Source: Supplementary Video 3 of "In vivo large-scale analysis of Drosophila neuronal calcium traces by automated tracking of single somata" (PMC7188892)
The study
The authors image the layer of Kenyon cell bodies of the mushroom body in living adult female Drosophila by spinning-disk confocal microscopy, and develop software to detect and track single cell bodies in 3D over time.

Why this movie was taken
It shows how an artificial sequence with known positions is made to test tracking. Left (REAL): nuclei of Kenyon cells (NLS-mCherry), middle 2D image of each 3D stack, not a projection, in XY (top) and XZ (bottom). Middle: computer-generated coordinates based on the real stack; top, all positions; bottom, a zoom inside the cloud with trajectories drawn over time. Right (SYNTHETIC): matching XY and XZ views, apparently of the stack rendered from those coordinates (its caption is cut off) as spheres blurred with a measured point spread function, with added noise. Real stacks have 45 planes 1.5 µm apart, one stack per 0.9 s; real XY field about 41 x 83 µm. The time step between movie frames is not stated; no clock or scale bar.

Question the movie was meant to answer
How do the shape, position and motion of the synthetic nuclei compare with those of the real tissue over time?

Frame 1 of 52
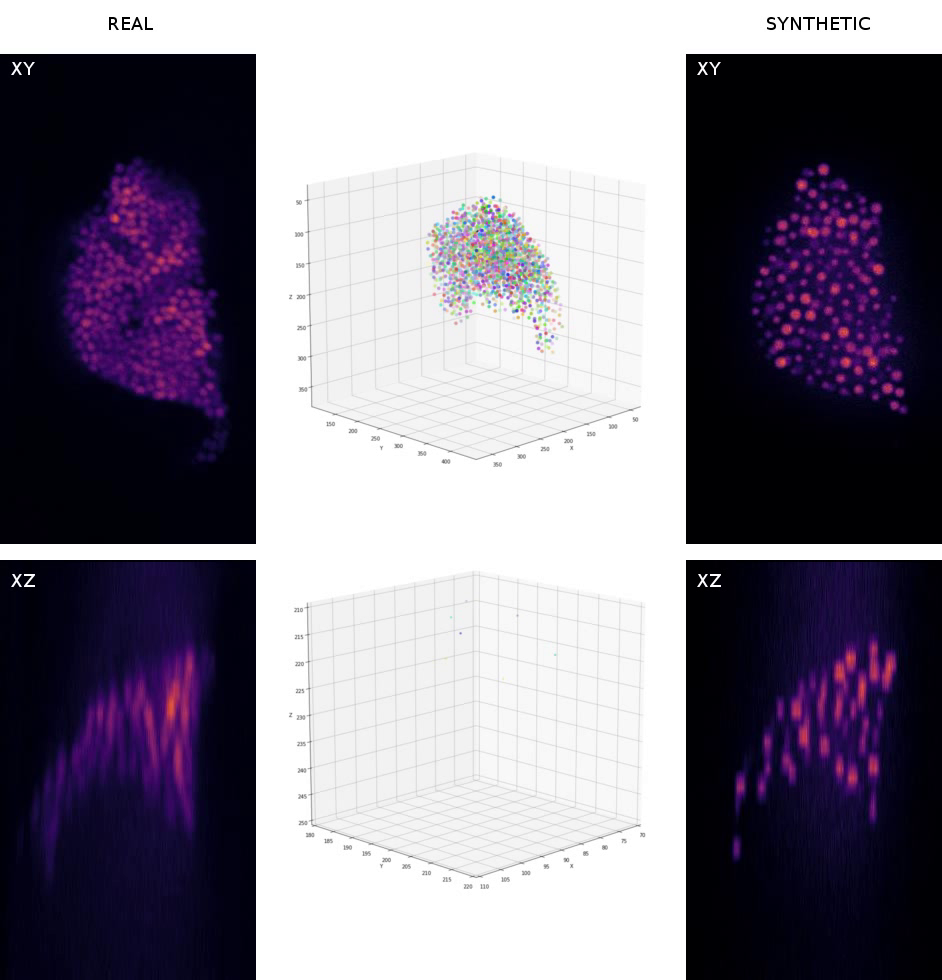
The tissue is the Kenyon cell body layer of the fly mushroom body, roughly 2,000 small neurons per hemisphere from other work. Their bodies sit in the outer brain cortex above the calyx, where their dendrites receive odour input. Each odour normally activates only a sparse subset, so reading this code from calcium signals requires following every soma individually. NLS-mCherry marks the nuclei and reports position, not activity. Adult Kenyon cells do not migrate, so any displacement should come mainly from the living brain being pushed and deformed, probably by muscle contractions, pumping or haemolymph flow. The synthetic sequence tests whether such motion can be modelled.

At the start, the real nuclei are packed almost edge to edge, as expected for neurons with only a thin rim of cytoplasm. They form a sloping, cap-like layer in XZ, with a small nucleus-poor gap inside the cluster, possibly a neurite bundle or trachea, and a thin tail of cells at one corner. The synthetic cloud reproduces the cap, but its nuclei look sparser and better separated, and the tail is largely missing in this plane. Axial blur stretches nuclei in both, but the real ones merge into longer streaks. No trajectories have accumulated, so motion cannot yet be compared.

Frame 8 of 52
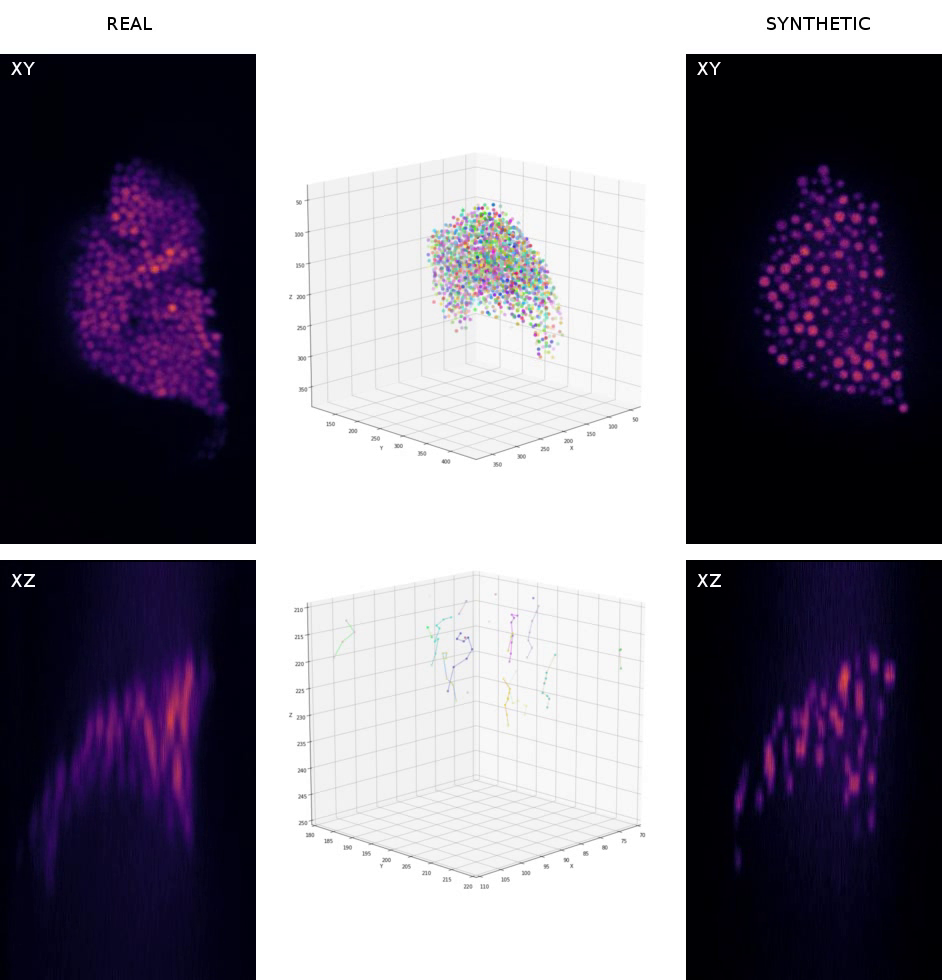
The Kenyon cell layer is being displaced as one mass along the depth axis, with no sign of neurons moving independently. In XZ the real cap hardly moves for the first few frames, then sinks toward higher Z, by about 1.6 µm in all if XZ spans the 45 planes, and keeps its slope. In XY its curved flank recedes inward and the tail fades, as expected if a fixed plane now cuts the descending cap nearer its apex. The changing brightness of individual nuclei therefore probably reflects cells entering or leaving focus, not altered NLS-mCherry expression. The whole layer also swings a few tenths of a micrometre sideways and back.

The synthetic cloud follows with a similar descent, inward shift and part of the sideways swing. Its neighbouring trajectories run mostly along Z in the same direction, with zigzags and small reversals, so a shared displacement carries local jitter. The net descent suggests slow sagging or relaxation of the exposed brain, or changing fluid pressure, while the swing could be a body movement or pumping added to it; the unstated time step prevents a firm choice. Overall motion matches so far, but the synthetic nuclei remain too sparse.

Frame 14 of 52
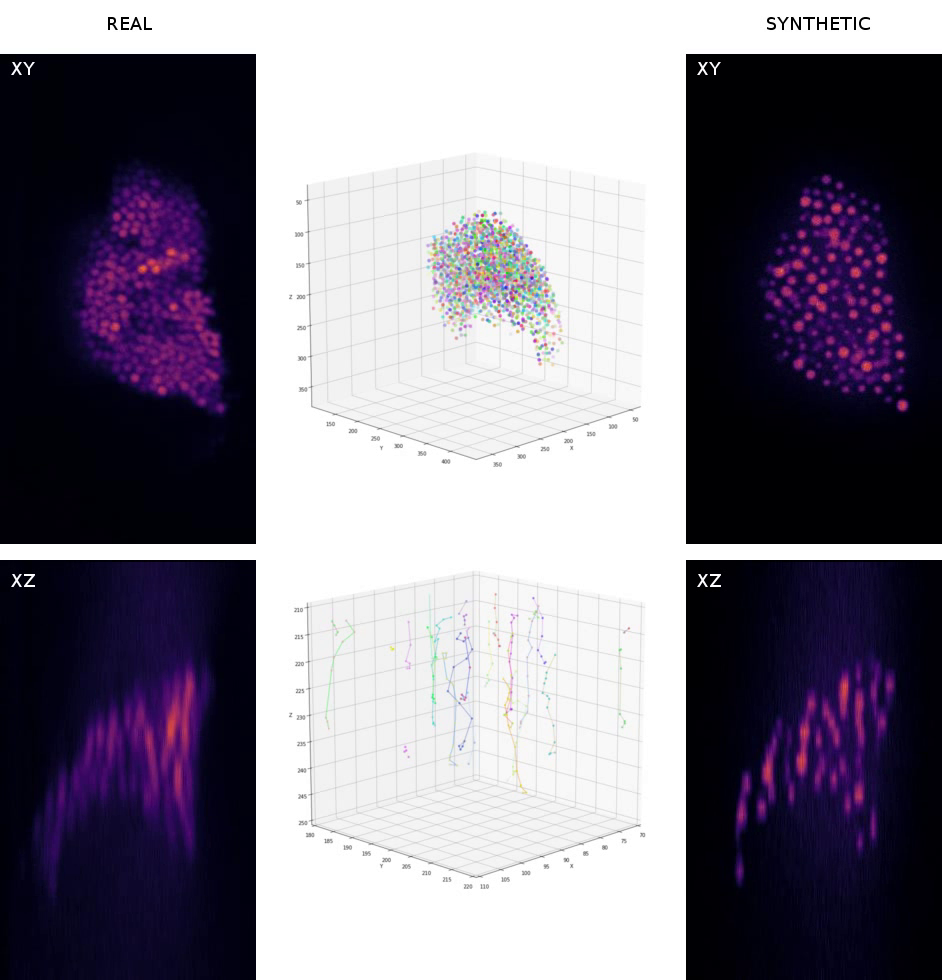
The Kenyon cell layer sinks further along the depth axis as a coherent sheet, by about 1.8 µm since frame 8 if XZ spans the 45 planes, a little more than one nuclear spacing. Most of this comes by frame 11, and the layer then almost pauses. The real cap keeps its slope. A band of bright NLS-mCherry nuclei stays in the same place, although the plane now cuts a slightly different level of it. The flank and tail fade further, and the sharp gap inside the cluster gives way to a broader, less empty zone, as expected if the plane leaves the level where that gap is open. The layer again swings sideways and back, peaking near frame 10. Settling could account for the net descent without reversal, while the repeated swing leaves room for body movement or pumping as a second influence.

The synthetic cloud descends similarly: most tracks lengthen steeply along Z, and others start as nuclei enter the zoomed volume. Its nuclei, however, brighten and fade from step to step, and after removing the shared motion they shift in XY by about 0.2 µm per frame, roughly three times the real value. Contacts and neurites may hold the real somata together. The synthetic nuclei also lack a comparable gap.

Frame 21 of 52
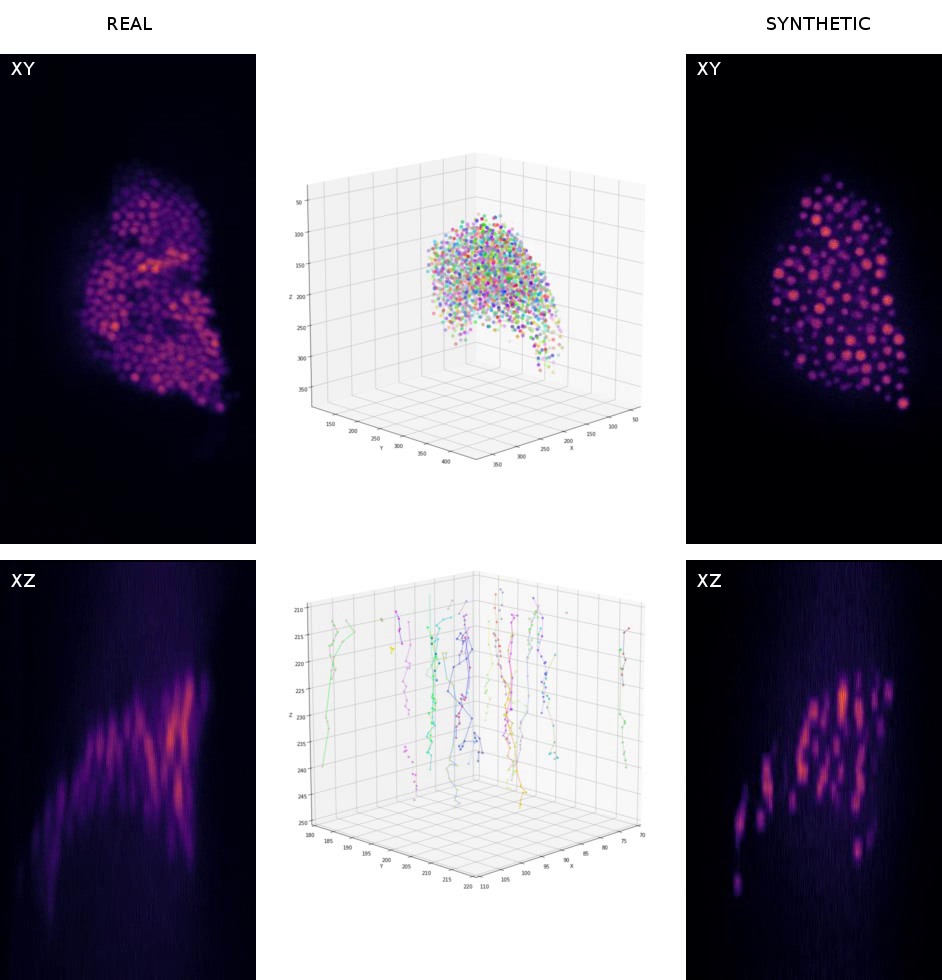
The Kenyon cell layer moves deeper as one body, still without a sustained reversal. After standing almost still until about frame 16, the real cap resumes a slow descent of roughly 1.2 µm, and its low flank reaches further down in XZ. In XY the bright NLS-mCherry band and its neighbours hold their places while the outer flank dims a little, and darker, nucleus-poor spots start to show toward the flank and deeper inside the cluster. Neurons that travel axially but barely rearrange sideways are probably carried by the surrounding tissue. Sagging would do this, but focus or stage drift would also give a uniform axial shift, and the nuclei alone cannot separate the two.

The synthetic cloud reproduces this slow drift, and well-separated tracks extend downward by similar amounts, so its common motion comes from a shared displacement. Its cells still differ individually: nuclei on the low flank dim and reappear in XZ, probably as small lateral steps carry isolated spheres through the section. In the real tissue, close packing keeps that flank continuous. The model therefore matches bulk motion better than local packing.

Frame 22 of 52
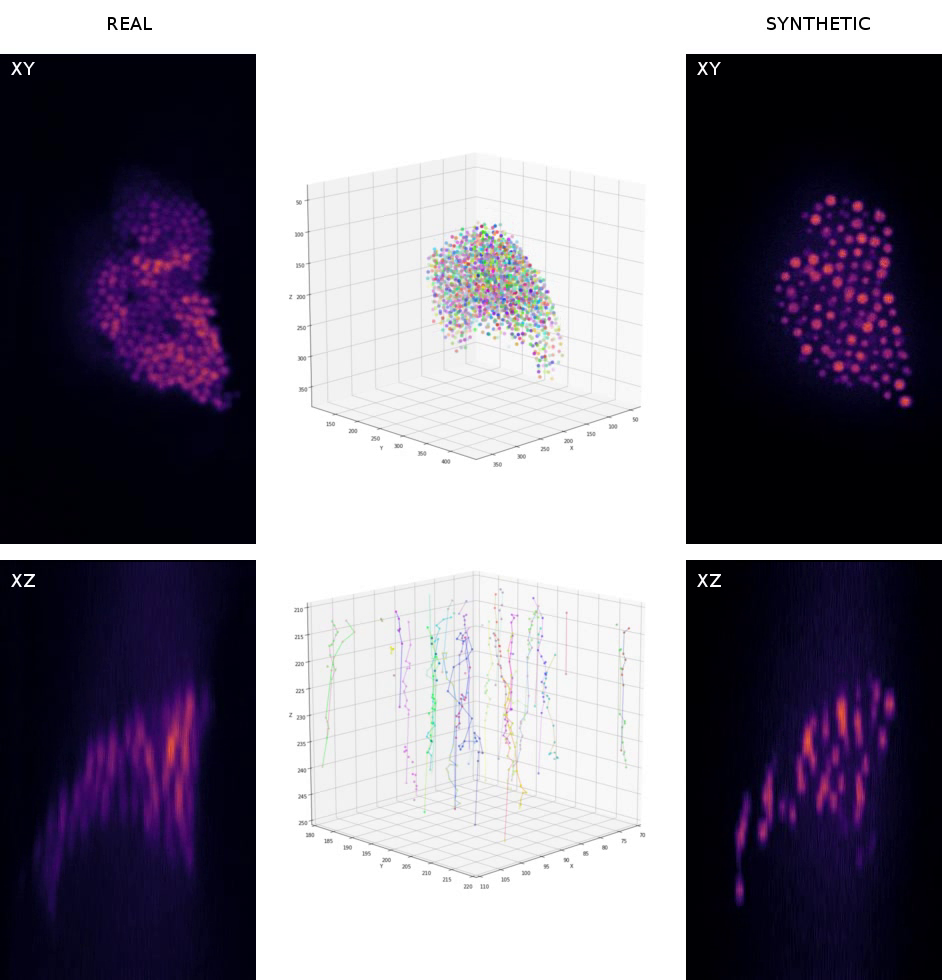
The Kenyon cell layer now makes an abrupt axial jump, about 2 µm between two frames if XZ spans the 45 planes, instead of its earlier slow sinking. The XY plane cuts a different level of the cap: its far upper lobe dims sharply, the flank draws in, and two nucleus-poor pockets that had only begun to show stand out, most clearly the one toward the flank. They may be passages for neurite bundles, glia or tracheae. The bright NLS-mCherry band stays in place but gains and loses some nuclei, so this plane now shows a partly different set of cells. In XZ the cap drops whole and its streak pattern is preserved, so the neurons rode with the tissue. Proboscis and other head muscle contractions move the fly's head, and imaging groups immobilise the proboscis for that reason (PMC8846588); such a movement could cause this jolt, though a focus or stage slip could too.

The synthetic cloud makes the same jump: it drops as a whole, and several tracks gain long, nearly parallel segments along Z. Its upper lobe also shrinks in XY, but no comparable pockets open.

Slow sagging alone cannot account for this step. Whether the layer springs back should help separate a transient push from a lasting shift.

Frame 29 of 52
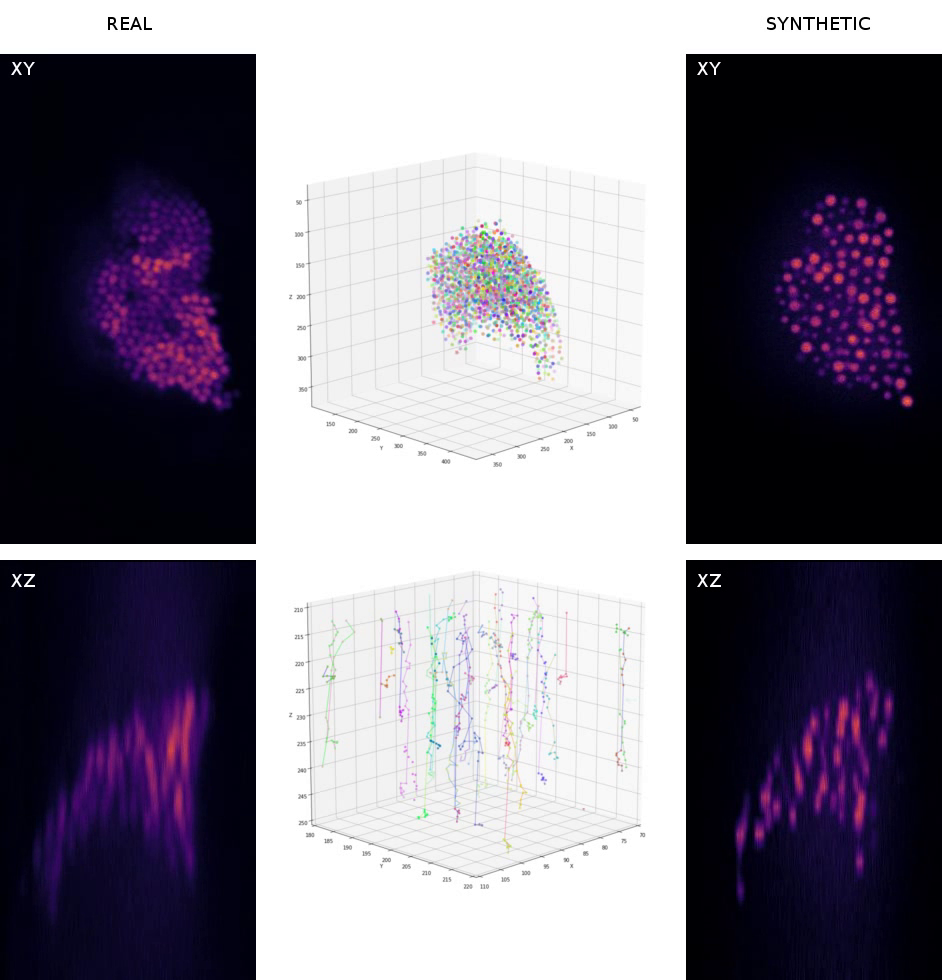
The Kenyon cell layer stays where the jolt left it and does not spring back. In the real tissue, the XZ cap keeps its depth and slope, and in XY both nucleus-poor pockets, the dim upper lobe and the bright NLS-mCherry cluster persist almost unchanged. A brief twitch with elastic recoil now looks less likely than a lasting shift, such as the brain settling into a new position, a sustained contraction, or a focus or stage slip. The neurons keep their neighbours, so the jolt apparently did not rearrange the packing.

The synthetic cloud also stops descending: tracks that made long axial jumps now end in small tangled knots, showing that local jitter continues once the shared displacement is nearly zero. This quiet period exposes the mismatch best. Synthetic nuclei still shift, brighten and fade in XZ, including one emerging below the inner edge, while the real pattern barely changes. This supports the earlier view that the model's independent jitter exceeds that of the packed somata.

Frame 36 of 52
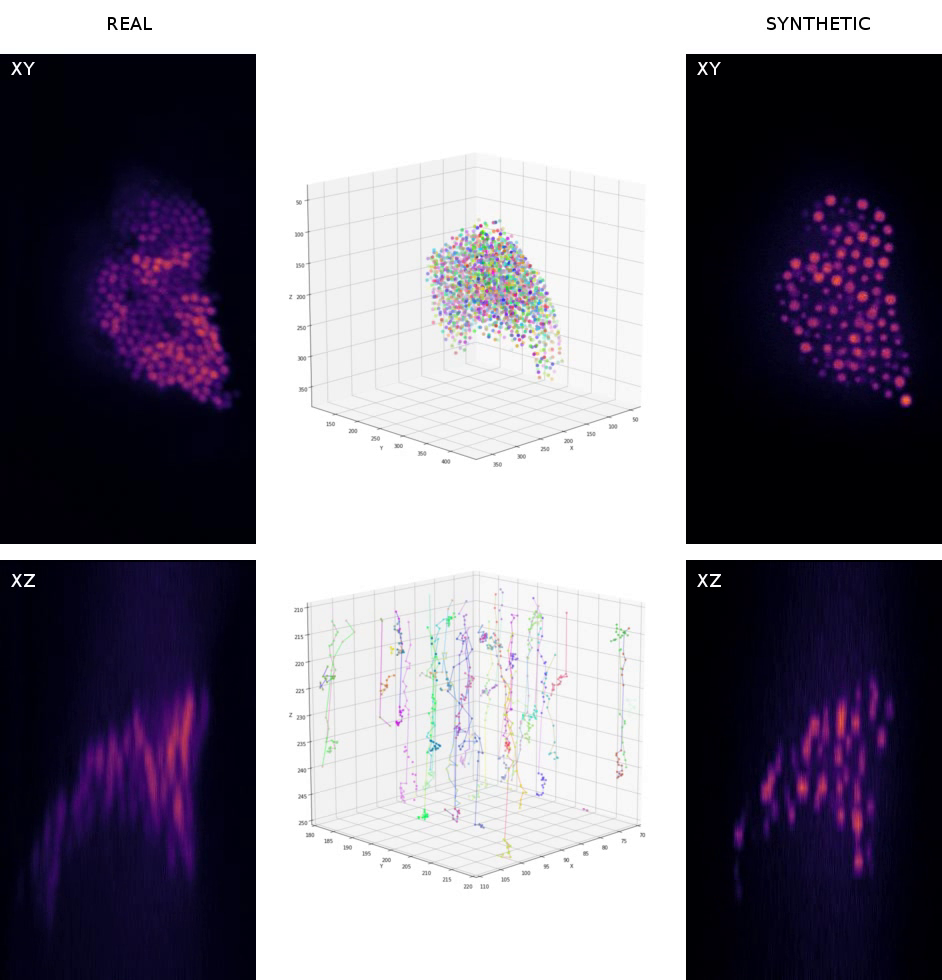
The Kenyon cell layer remains settled at its new depth, with neither recoil nor a second jolt. In the real tissue, the NLS-mCherry nuclei keep their XY arrangement around both nucleus-poor pockets. The XZ cap is almost unchanged, apart from a slightly lower-reaching flank that could just be a small shift of the section. This longer hold makes a brief contraction still less likely, but cannot separate a lasting tissue shift from focus slip.

The synthetic tracks mostly thicken into compact knots, so their positions wobble around a stable place instead of drifting apart. Most bright synthetic nuclei in XY can also be matched to their earlier positions, while in XZ some fade and return, as expected when small steps carry sparse spheres across a thin section. The wobble itself is larger than in the tissue: once shared motion is removed, synthetic nuclei shift by about 0.2 µm per frame in XY, against about 0.05 µm for real ones. Packed somata, held by their neighbours, glia and neurites, probably have less room for independent movement than the model allows.

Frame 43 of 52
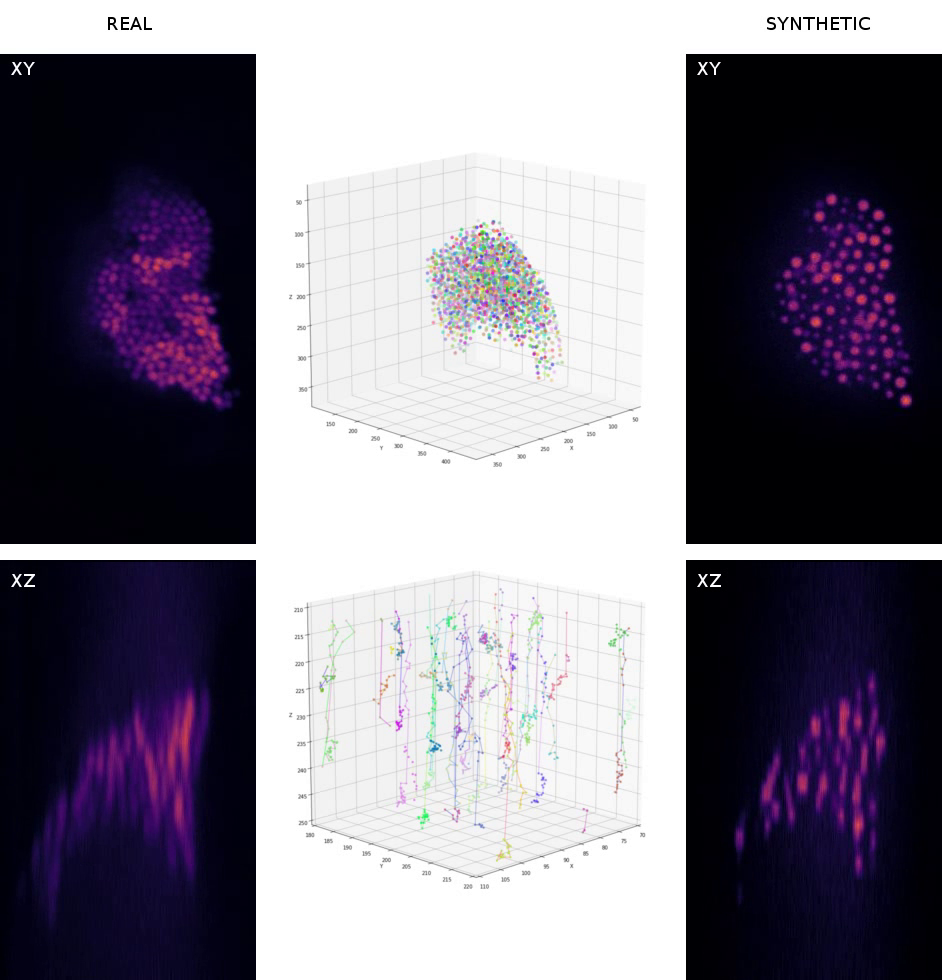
The Kenyon cell layer stays at rest in its displaced position, now about 20 frames after the jolt. The real NLS-mCherry nuclei keep the same neighbours, both nucleus-poor pockets persist, and the XZ cap holds its depth and slope. Without a large push, the somata stay in place to well within a nuclear diameter, probably held by tight packing, surrounding glia and their neurites; in other work, cortex glia wrap individual neuronal bodies in a honeycomb (PMC7998100). That stability is what would let a tracker recognise a neuron by its position.

Most synthetic tracks keep thickening into bounded knots, so their jitter is not building into a steady drift, although one track near the edge of the zoomed volume creeps slowly deeper. Another, near the volume's deep edge, makes an isolated step, apparently deeper, while its neighbours stay put, so this is individual motion rather than shared displacement. No matching step shows in the real planes, but a single XY and a single XZ plane sample only a few of the cells. Synthetic nuclei at the XZ margins still fade and return, which fits jitter carrying sparse spheres through a thin section.

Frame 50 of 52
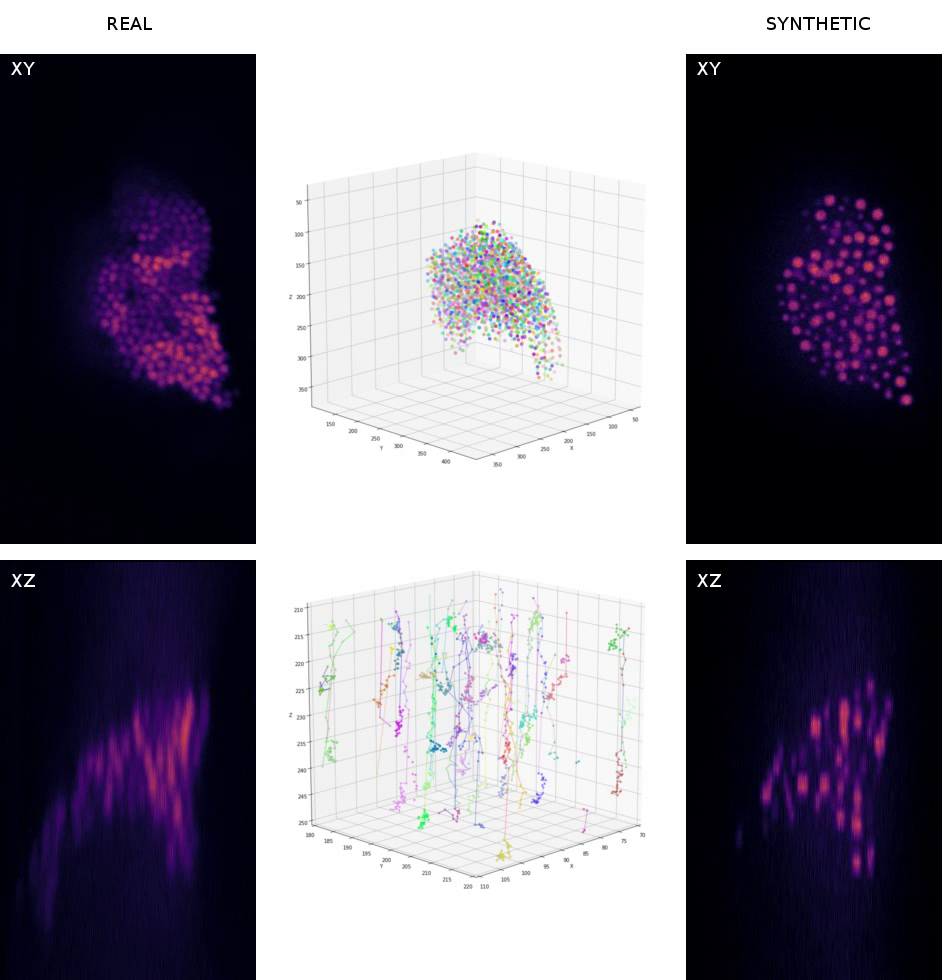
The Kenyon cell layer remains settled to almost the end of the movie, with no recoil and no new jolt. The real NLS-mCherry nuclei keep the same XY neighbours, while in XZ the streaks near the deep inner edge and along the flank change shading without the cap growing or moving. With crest depth unchanged and the layer creeping sideways by only about a tenth of a micrometre, this is more likely a slightly different set of cells in the section than neurons moving past one another.

The synthetic cloud also holds its depth, and its tracks mostly add points to existing knots. In XZ a second nucleus comes fully into view at the deep inner edge and stays, another flickers at the outer upper margin before remaining visible, and one on the flank fades. Submicrometre steps could do this to separated spheres, whereas the real layer changes only its shading.

Overall, the model reproduces the cap, the shared descent, the jolt and the lasting rest. It falls short on packing and internal pockets, so crowded real somata would probably be harder to separate, while its own nuclei jitter more than the real ones.

